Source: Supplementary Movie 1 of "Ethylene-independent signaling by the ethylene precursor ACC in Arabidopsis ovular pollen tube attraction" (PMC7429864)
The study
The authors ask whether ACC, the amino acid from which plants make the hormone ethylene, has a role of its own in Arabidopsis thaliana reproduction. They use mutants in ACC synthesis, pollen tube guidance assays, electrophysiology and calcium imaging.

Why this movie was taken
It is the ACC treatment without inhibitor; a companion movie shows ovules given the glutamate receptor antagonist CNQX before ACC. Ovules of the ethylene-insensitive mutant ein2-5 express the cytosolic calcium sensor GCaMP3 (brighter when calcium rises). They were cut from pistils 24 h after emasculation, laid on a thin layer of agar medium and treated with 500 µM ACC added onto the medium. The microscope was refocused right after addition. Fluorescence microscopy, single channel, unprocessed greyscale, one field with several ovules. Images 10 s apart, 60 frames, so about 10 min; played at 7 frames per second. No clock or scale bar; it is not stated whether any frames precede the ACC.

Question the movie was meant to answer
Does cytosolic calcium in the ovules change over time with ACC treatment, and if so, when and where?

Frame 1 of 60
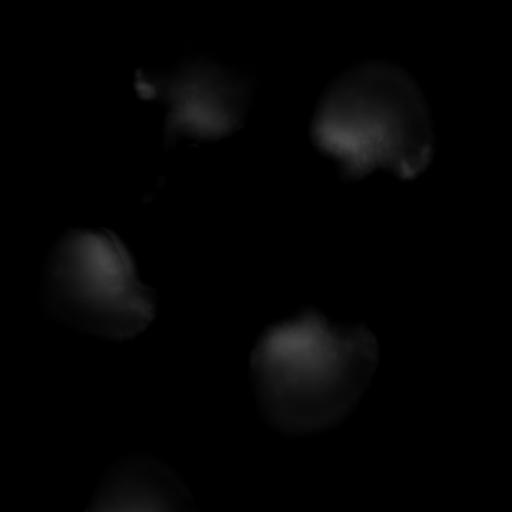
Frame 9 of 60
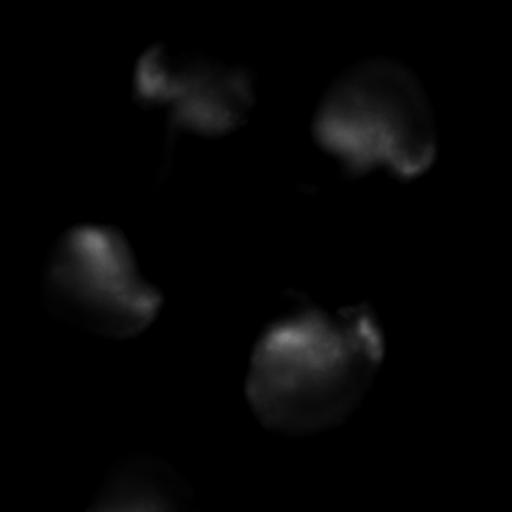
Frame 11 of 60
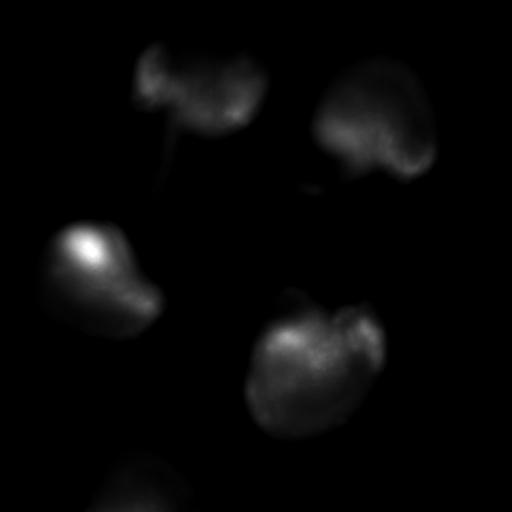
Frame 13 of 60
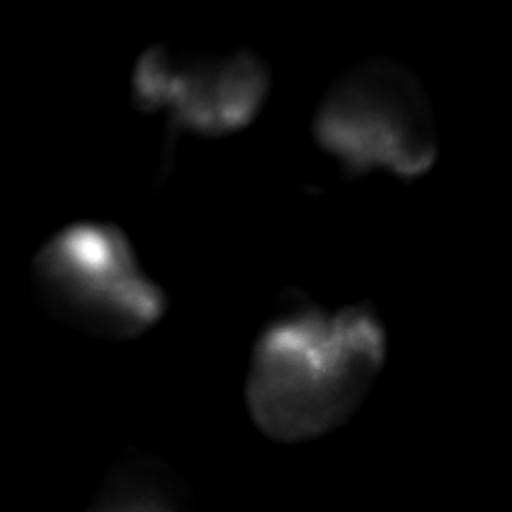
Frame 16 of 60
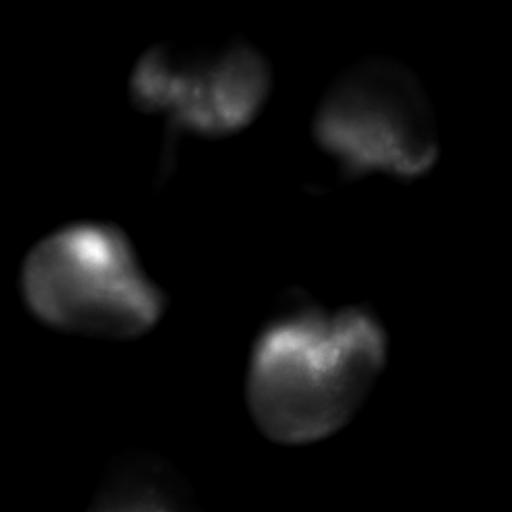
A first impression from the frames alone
Activity hands over from the tip to the funiculus-side body, and the tip fades as the body rises. Frames: in the upper left ovule the tip lights first and fades over frames 22-29 as the patch beside the funiculus attachment climbs. In the left ovule the tip fades over frames 16-22 while the band along the funicular flank takes over. In the lower ovule the tip declines before the funiculus-junction streak strengthens at about frames 24-26. The upper right ovule repeats tip first, funiculus side later (frames 43-46). Start times differ by minutes, but the end state is similar: a dim tip and a bright funiculus or chalaza side. Inference: ovules may carry an intrinsic polarity in channel type, desensitisation or calcium removal, with transient responses at the tip and longer ones near the funiculus. A simple ACC diffusion front would not obviously make the first site switch off while ACC is still present. The left ovule is an imperfect case, because its two ends began together.

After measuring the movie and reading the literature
Ovule tip calcium flares early, then fully recovers
In one field of four Arabidopsis ovules given ACC, calcium began to rise at the presumed tip (the pollen tube's entry end) before most of the ovule and later fell back to its starting level there while most of the body stayed raised, but only one of the four shows a clear hand-over from tip to body, and added liquid rather than ACC could be the cause of the tip flare.

The micropyle is where the pollen tube enters an Arabidopsis ovule; the funiculus is its stalk. The paper says ACC raises calcium first near the funiculus, then elsewhere. The first reader saw the reverse, with the tip switching off as the body took over. The deciding control, regional traces after water alone, is not available, so whether ACC itself causes the tip flare is open.

The hand-over is not general. It is clear in one of four ovules (upper left) and weak in another, whose whole-ovule rise of about 46 % is below the water mean in Fig. 4c. In the other two, tip and body rise and fall together (correlations 0.81 and 0.87).

Two narrower facts hold. First, the tip reaches a tenth of its own rise before the body in four of four ovules, by 90, 30, 20 and 10 s; at half-rise this holds in three, and the left ovule reverses. Second, the tip returns to within 6 % of its start level in four of four, while the bright body patch keeps 22-74 % of its rise. Tissue of matched brightness elsewhere in the same ovule starts later and recovers less, clearly in three ovules and marginally in the upper right.

The first reader's geography needs correction. Raised signal persists over most of the body, not only beside the funiculus. The upper left stalk recovers as the tip does, and 10-22 % of non-tip pixels recover. This is a tip-against-body difference, not a clean tip-against-vascular one. Only one tip is labelled by the authors; three are identified by shape.

In the CNQX movie, two of two ovules show the body leading and the tip staying raised. That fits a drug-sensitive tip flare. It also fits prior wetting, which those ovules had received; in roots, solvent alone gives such transients. Two tips here were rising within 40 s of the drop. Movement may add to the fade in the two ovules whose outlines shift, but the two steady ones recover too.

The best reading is a regional difference in response kinetics, seen in four ovules of one field. Its mechanism is untested, and published recordings give no clear support for channel desensitisation. Cell-type-specific responses to one agonist are known in roots, so this is a new case of a known kind. What remains is that the published order does not describe every ovule in the paper's own movie: Fig. 4a shows an early tip, and Fig. 4b plots the ovule that best fits the text. Re-analysing the 13 water ovules by region would settle it.

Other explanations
1. Liquid, osmotic or touch response at the tip, then ACC in the body: 0.4 as main cause of the tip flare. For: UL and UR tips are rising by frames 2-4, right after the drop and refocus; water gave about 80 % mean rise, up to about 230 % (Fig. 4c); solvent alone gives GCaMP3 transients in roots and pre-wetting was tried to dampen them; Movie 2 ovules were pre-wetted. Against: LO and L tips start about 50 s or more in. Untested.

2. ACC reaches thin tip first: contributes to onset order 0.4, to tip decay 0.1. For: minutes of lag in UL and UR. Against: does not explain recovery with ACC still present; L body is first to half-rise.

3. Movement or defocus: sole cause 0.12. For: outlines shift in UL and L, tip sharpness falls in mid-movie. Against: brightest-pixel tracking gives the same decay; UR and LO hardly move and also recover.

4. Dim-pixel or clipping artefact: sole cause 0.07. Matched-brightness tissue does not behave the same in UL, L, LO; UR only partly separated.

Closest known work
Nearest in kind: PMC7503278 (opened), GCaMP3 in separate Arabidopsis root cell types: the same agonist (glutamate, ATP) gives transient, multiphasic or sustained responses by cell type, and solvent alone gives transients. Left as new: the organ, the agonist ACC, the micropylar position and full tip recovery.
Source PMC7429864 (opened): same movie; reports funiculus-first then spread, whole-ovule values only. Left as new: regional timing that disagrees with that wording.
PMC9586480 (opened): amino acids spreading by diffusion and flow trigger GLR3.3-dependent waves in leaves; could explain onset order, not selective decay.
PMC11479355 (opened): GLR review; mentions the ACC ovule response only as transient.
PMC10879309 (opened): synergid calcium oscillations on pollen tube contact; other stimulus, other cells.
PMC6915048, PMC10452086 (opened): ACC reviews; no regional ovule calcium in the passages found.

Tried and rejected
General hand-over: rejected, clear in 1 of 4. Persistence limited to the funiculus side: rejected, body-wide in UL, L and LO, and the UL stalk recovers. Bleaching: rejected as cause of the tip-only fade. Dim-pixel artefact: rejected in 3 of 4, marginal in UR. Spliced or repeated frames: none. Defocus as sole cause: unlikely. Not possible here: water control by region, more ACC fields, ratiometric or confocal data. Eight searches found no other regional ovule response to ACC.

